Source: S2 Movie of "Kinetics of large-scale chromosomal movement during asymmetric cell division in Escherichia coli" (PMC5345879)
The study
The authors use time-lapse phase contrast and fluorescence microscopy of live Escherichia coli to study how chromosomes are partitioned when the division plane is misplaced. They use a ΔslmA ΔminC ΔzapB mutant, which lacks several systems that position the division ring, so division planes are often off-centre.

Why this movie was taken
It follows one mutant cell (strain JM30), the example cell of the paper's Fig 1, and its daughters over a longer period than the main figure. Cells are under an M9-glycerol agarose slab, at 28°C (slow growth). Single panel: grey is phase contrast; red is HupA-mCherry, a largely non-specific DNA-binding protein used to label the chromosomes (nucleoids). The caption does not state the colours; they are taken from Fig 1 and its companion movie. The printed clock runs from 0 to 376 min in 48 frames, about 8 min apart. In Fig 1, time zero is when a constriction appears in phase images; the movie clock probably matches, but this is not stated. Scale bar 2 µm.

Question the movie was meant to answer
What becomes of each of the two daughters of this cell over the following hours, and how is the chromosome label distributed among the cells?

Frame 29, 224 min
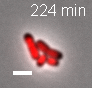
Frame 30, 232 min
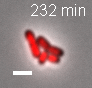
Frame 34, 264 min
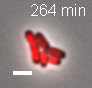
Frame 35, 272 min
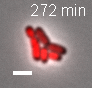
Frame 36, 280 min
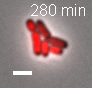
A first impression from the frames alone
Offspring of equal size grow very unequally, and the slow one carries the founder's old pole. Seen: the small daughter divides near its middle into halves of about 1.3 µm. By 376 min the half beside the long cell has about doubled, while its sister has grown only about two-fifths. Tracing the poles from 0 min, the slow half keeps the founder's outer old pole with its DNA-poor cap, and the fast half has the two newer poles. The slow half has free space on its outer side and the fast half is hemmed in, so simple crowding does not explain the difference. Known: old-pole cells of E. coli can grow slightly more slowly, and aggregates can collect at old poles. This gap looks much larger than that. Inference: an aggregate or inclusion in the old-pole cap, or chromosome damage or incomplete transfer from the founding off-centre septum that shows only after one more replication round. The small cell from the later off-centre division carries the founder's other old pole and also grows little, though its observation is short.

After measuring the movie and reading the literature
One of two equal sister bacteria lengthens slowly
In one pair of sister E. coli cells born at similar length, one lengthens about half as fast as the other, but coarse width measurements suggest it may thicken instead, so slower growth in volume and its cause are not shown.

The test this finding most needs, many lineages with known pole age, cannot be run: there is one pair, and the companion movies opened do not follow granddaughters of this strain. A second test came out against the strong reading. When the measured widths are included, the growth gap disappears: volume rates are 0.0027 per minute for the supposedly fast half and 0.0032 for the slow one. The width change is about one pixel and the two cells were measured by different edge rules, so this does not prove equal growth. It does mean that only slower lengthening has been shown.

That much is seen. In one pair, the inner half goes from 1.2-1.3 to 2.45 µm and the outer half from about 1.38 to 1.70 µm. Rates are 0.0031 and 0.0016 per minute, with separate intervals, and a second set of axes agrees. The outer half does not lengthen between 328 and 376 min. It is the slowest of nine cells measured: 2.0 standard deviations below the paper's mean, but 3.3-3.5 below the other eight here.

Pole tracing is right: the outer half carries the founder's outer pole. The link to pole age is mixed. In 3 of 4 sister pairs the cell with the older pole is numerically slower, in 2 by about three standard errors, one of them with a poorly placed end. In one pair it is slightly faster. The small cell from the later off-centre division, said to grow little, lengthens at 0.0032 per minute, like its sister. The mother of the pair carried the suspected pole and averaged 0.0030, yet was nearly flat at first. Four pairs in one colony neither establish nor exclude an effect.

Aggregates and chromosome damage are untested. There is no marker and the label is saturated. Ordinary variation, perhaps with thickening, is the plainest account, but it is an inference. Published old-pole deficits average 2.2%, with rare arrests, so unequal sisters are a known kind of event.

The length method can find a stall: one of four cells in the ftsK-mutant movie stops at about 2.0 µm. The paper says both daughters grew and divided several times and does not compare these sisters; Fig 1 and the viewed page of its dataset cover only the first division. The small daughter's line divides just once here, a modest caveat about that sentence.

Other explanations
1) Old-pole ageing or polar aggregate, about 18%. For: S2 keeps the founder's outer pole; 3 of 4 pairs lean this way: S2 vs S1 -49% (z -2.9), V vs U -37% (z -3.0, but U's inner end is poorly placed), T vs B -6% (z -0.3). Against: L1 vs L2 +9% (z 0.9) and T, with the founder's other outer pole, is at 0.0032/min; S carried the suspected pole and averaged 0.0030. But S was nearly flat at 16-48 min (0.0004/min, 3 points), so S is not a clean normal control. No aggregate marker; mean published effect 2.2%. 
2) Thickening, tilt, overlap or segmentation, about 14%. For: the volume gap disappears with the measured widths; S2 touches S1 and V. Against: length is stable to ±8° axis change and in three definitions; outer cap stays visible. 
3) Delayed chromosome damage or incomplete transfer, about 9%. For: lengthening stops after about 328 min. Against: S divided and both halves keep label. Untestable: label saturated, no SOS or locus marker. 
4) Contact, nutrient or light stress, about 9%. S2's outer side is free and S1 is hemmed in yet lengthens; S2's inner end does abut S1. Not excluded.

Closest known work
Nearest: PMC546039 (opened, passages), Stewart 2005: old-pole sister 2.2% slower on average in 7,953 pairs; 16 cells ceased growing. Same: unequal sisters and occasional arrest. Different: larger gap here, one pair, off-centre founding division. What is left as new is this single example, plus possible thickening. PMC11578582 (opened, passages): slower old daughters, ribosomes and aggregates. PMC6792439 (opened, passages): slower old-pole daughters without external stressors. PMC4125044 (opened, passages): related slmA min cells; searched passages gave no sister comparison. PMC7193368 (abstract only): light-induced growth arrest, in B. subtilis.

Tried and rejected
Threshold segmentation merged cells; automatic axes failed for nearly round S2. Nucleoid width in a check merged with the neighbour and was discarded. The 1.16 µm valley width of S2 at frame 48 became 0.94 with an outer-edge rule. My earlier statement that widening explains only part of the deficit is withdrawn: a check shows it could explain all. My earlier statement that S simply grew normally is narrowed because of its flat start. UL, LL and LR in S4 movie switch end type or jump and gave no rates.

